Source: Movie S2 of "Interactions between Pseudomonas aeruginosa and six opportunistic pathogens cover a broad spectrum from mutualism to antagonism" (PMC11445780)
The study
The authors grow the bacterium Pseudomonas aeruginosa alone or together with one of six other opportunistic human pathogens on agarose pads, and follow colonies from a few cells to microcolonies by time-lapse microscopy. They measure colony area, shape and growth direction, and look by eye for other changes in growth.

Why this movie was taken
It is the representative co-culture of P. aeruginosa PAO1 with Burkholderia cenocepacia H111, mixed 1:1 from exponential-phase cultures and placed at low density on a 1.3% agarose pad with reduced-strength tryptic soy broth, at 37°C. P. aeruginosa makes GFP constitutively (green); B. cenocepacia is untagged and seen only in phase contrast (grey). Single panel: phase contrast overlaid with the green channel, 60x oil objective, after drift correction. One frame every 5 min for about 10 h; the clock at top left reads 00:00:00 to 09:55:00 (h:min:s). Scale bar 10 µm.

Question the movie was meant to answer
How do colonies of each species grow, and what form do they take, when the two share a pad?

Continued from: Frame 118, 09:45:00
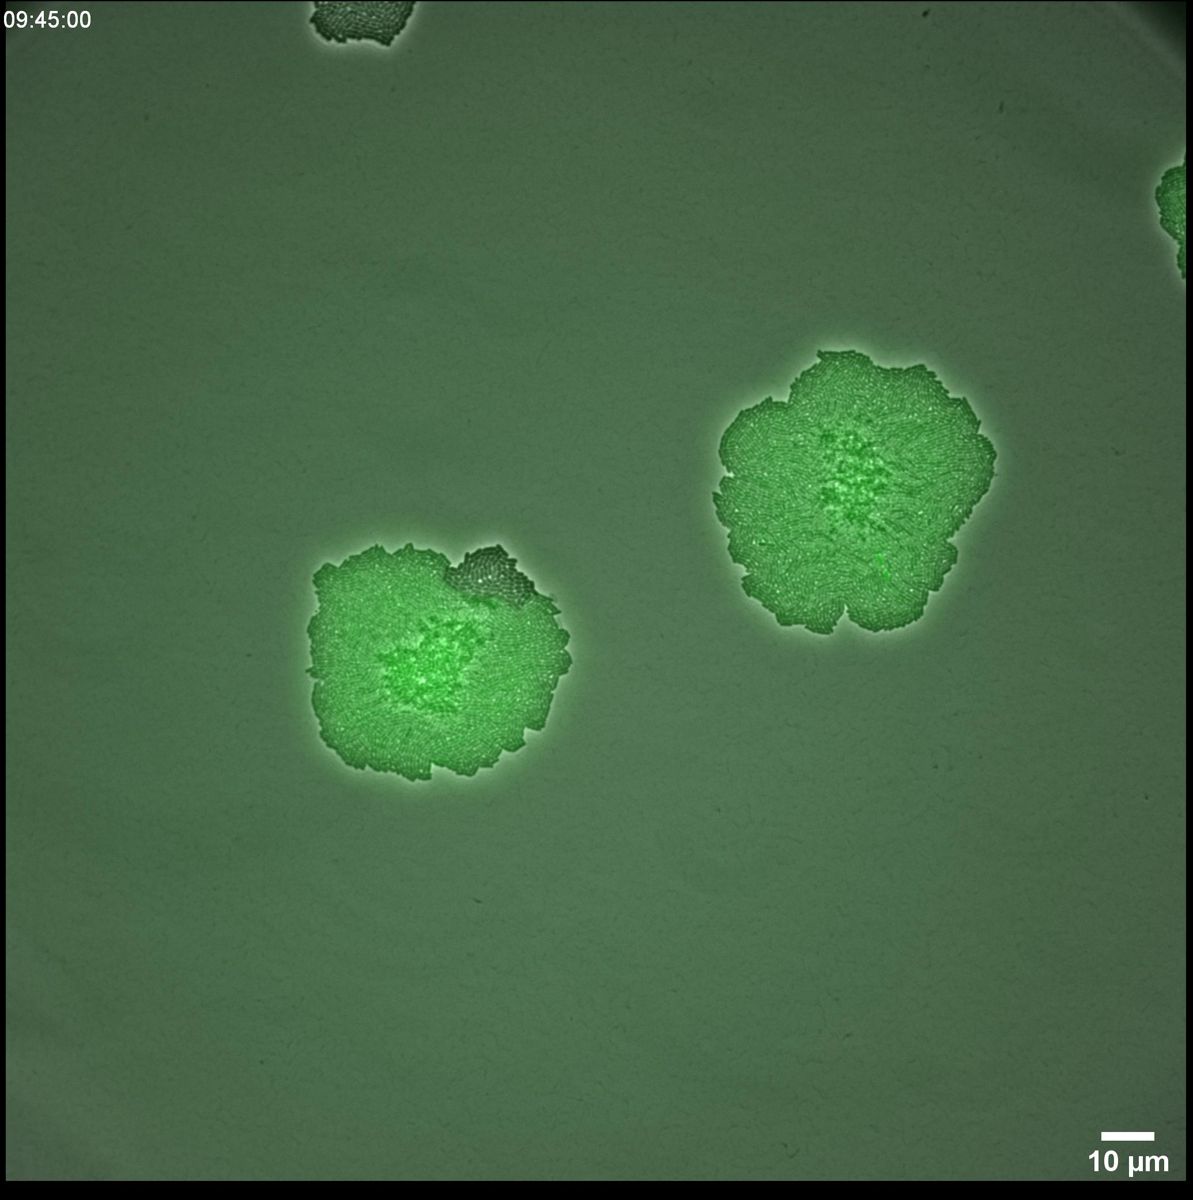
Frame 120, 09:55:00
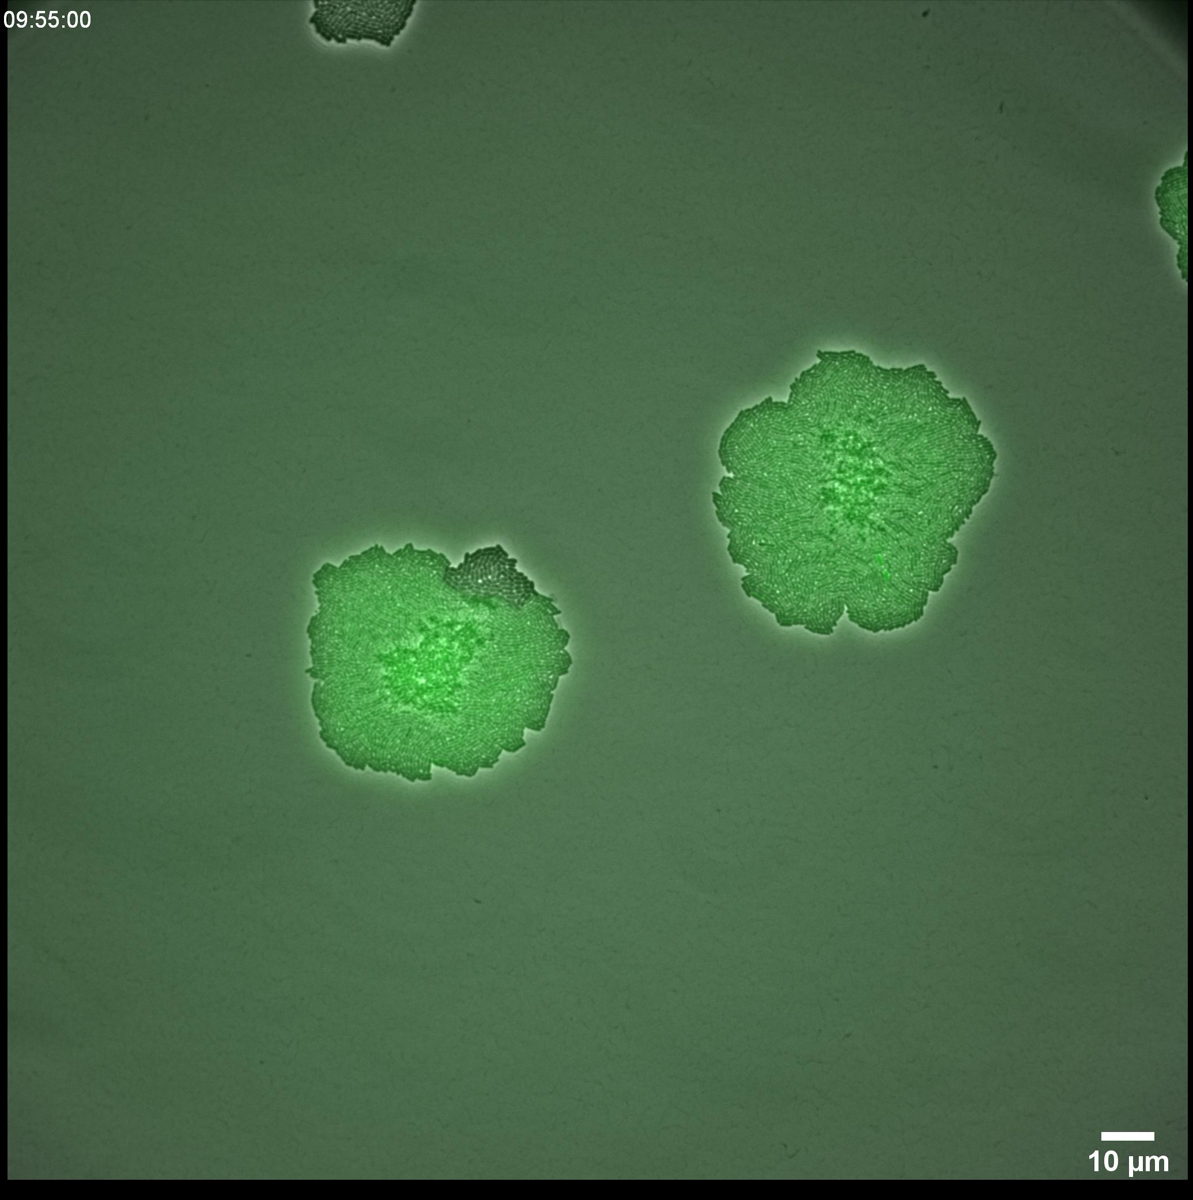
Neither species visibly changed over these last 10 min. At its early doubling time of roughly 30 to 35 min, *P. aeruginosa* would have gained about a fifth to a quarter in area. Instead its margins, notches and disordered centres are unchanged in both the contacting and the untouched colony, so the stall is real and does not depend on contact. *B. cenocepacia* also keeps its outline and phase-dark cells. Whether the arrested cells are starved, inhibited or still slowly metabolising cannot be seen.

The species finish with different forms. *P. aeruginosa* built broad, lobed sheets about 45 to 55 µm across with probably thickened centres, whereas *B. cenocepacia*, which stopped expanding hours earlier, remains a tight cap about 17 µm wide, held in place but partly enclosed. *P. aeruginosa* ended up with most of the surface by growing longer and faster around its neighbour, without visible killing or invasion. Whether its early arm was directed growth remains open with one colony in contact.

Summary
Rod-shaped cells held between agarose and glass elongate, divide and push their sisters outward, so founders became clonal sheets shaped by cell alignment, adhesion and neighbours. By 01:15 both species were growing. *P. aeruginosa* formed one spindle and one splayed cluster, while *B. cenocepacia* folded into a compact mosaic by 01:30. *P. aeruginosa* soon doubled its area about every 30 to 32 min and *B. cenocepacia* every 39 to 45 min, a difference present before contact. The nearer *P. aeruginosa* colony sent a continuous arm to *B. cenocepacia*, touching it between 03:20 and 03:30. The arm then widened against the neighbour, which flattened but held its place, and by about 04:15 the colony had filled most of its notches.

Expansion collapsed in all measurable colonies between about 04:15 and 04:45, touching or not. *B. cenocepacia* essentially stopped then, whereas *P. aeruginosa* crept on until about 08:30 and had nearly stopped by 09:45. Its crowded centres became disordered from about 05:05 in the contacting colony and 06:00 in the distant one, and rods against the neighbour followed from about 07:15, probably as rods tipped or stacked. Depletion of oxygen or nutrients probably imposed the slowdown. The species ended as adjoining, unmixed territories without visible lysis.

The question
The movie answers this partly. It shows form clearly: *P. aeruginosa* elongates or branches (03:30), then fills in to broad, lobed sheets about 45 to 55 µm across, whereas *B. cenocepacia* stays compact and becomes a cap about 17 to 18 µm wide, partly enclosed by its neighbour (04:50 to 09:55). *P. aeruginosa* grows faster and longer and takes most of the surface, and the boundary stays sharp.

The 03:30 frame also shows growth biased toward *B. cenocepacia*, but with one contacting colony this cannot be told from inherited cell alignment. Without either species grown alone, the movie cannot show whether sharing the pad changed growth rate or final size. The second *B. cenocepacia* colony is cropped.

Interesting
1. The *P. aeruginosa* arm facing *B. cenocepacia* advanced about 12 µm in the hour before contact, twice as far as its other arms, although it had been the shortest. This could mean sensing of a diffusible cue, perhaps with pili, or chance alignment. In other work, supernatant of one of two *B. cepacia* isolates enhanced *P. aeruginosa* twitching, but attraction to *S. aureus* involved single explorer cells (PMC6910820), which are absent here. Confidence in the bias is high, in attraction low. Test: measure arm angles across many colony pairs against randomised neighbour positions, with *pilA* mutants and localised *B. cenocepacia* supernatant.

2. Contacting and untouched *B. cenocepacia* stopped within about 15 min of each other, as *P. aeruginosa* slowed about fivefold but continued. This suggests a shared limit to which *B. cenocepacia* is more sensitive, or a diffusible *P. aeruginosa* inhibitor. In the companion movie with fast-growing *E. coli*, *P. aeruginosa* nearly stops by about 02:30, as an earlier-exhausted shared supply would predict. Confidence is moderate for contact-independence, low for cause. Test: grow it alone, vary oxygen, and use *P. aeruginosa* siderophore, quinolone or cyanide mutants; a viability dye would show whether arrested cells survive.

3. The contacting *P. aeruginosa* colony became disordered centrally nearly an hour before the larger, untouched one, and later also along the contact itself. Neighbour resistance may raise internal pressure, though initial alignment could matter. Confidence is low, with one colony each. Test: confocal imaging of colonies beside *B. cenocepacia*, inert barriers or nothing.

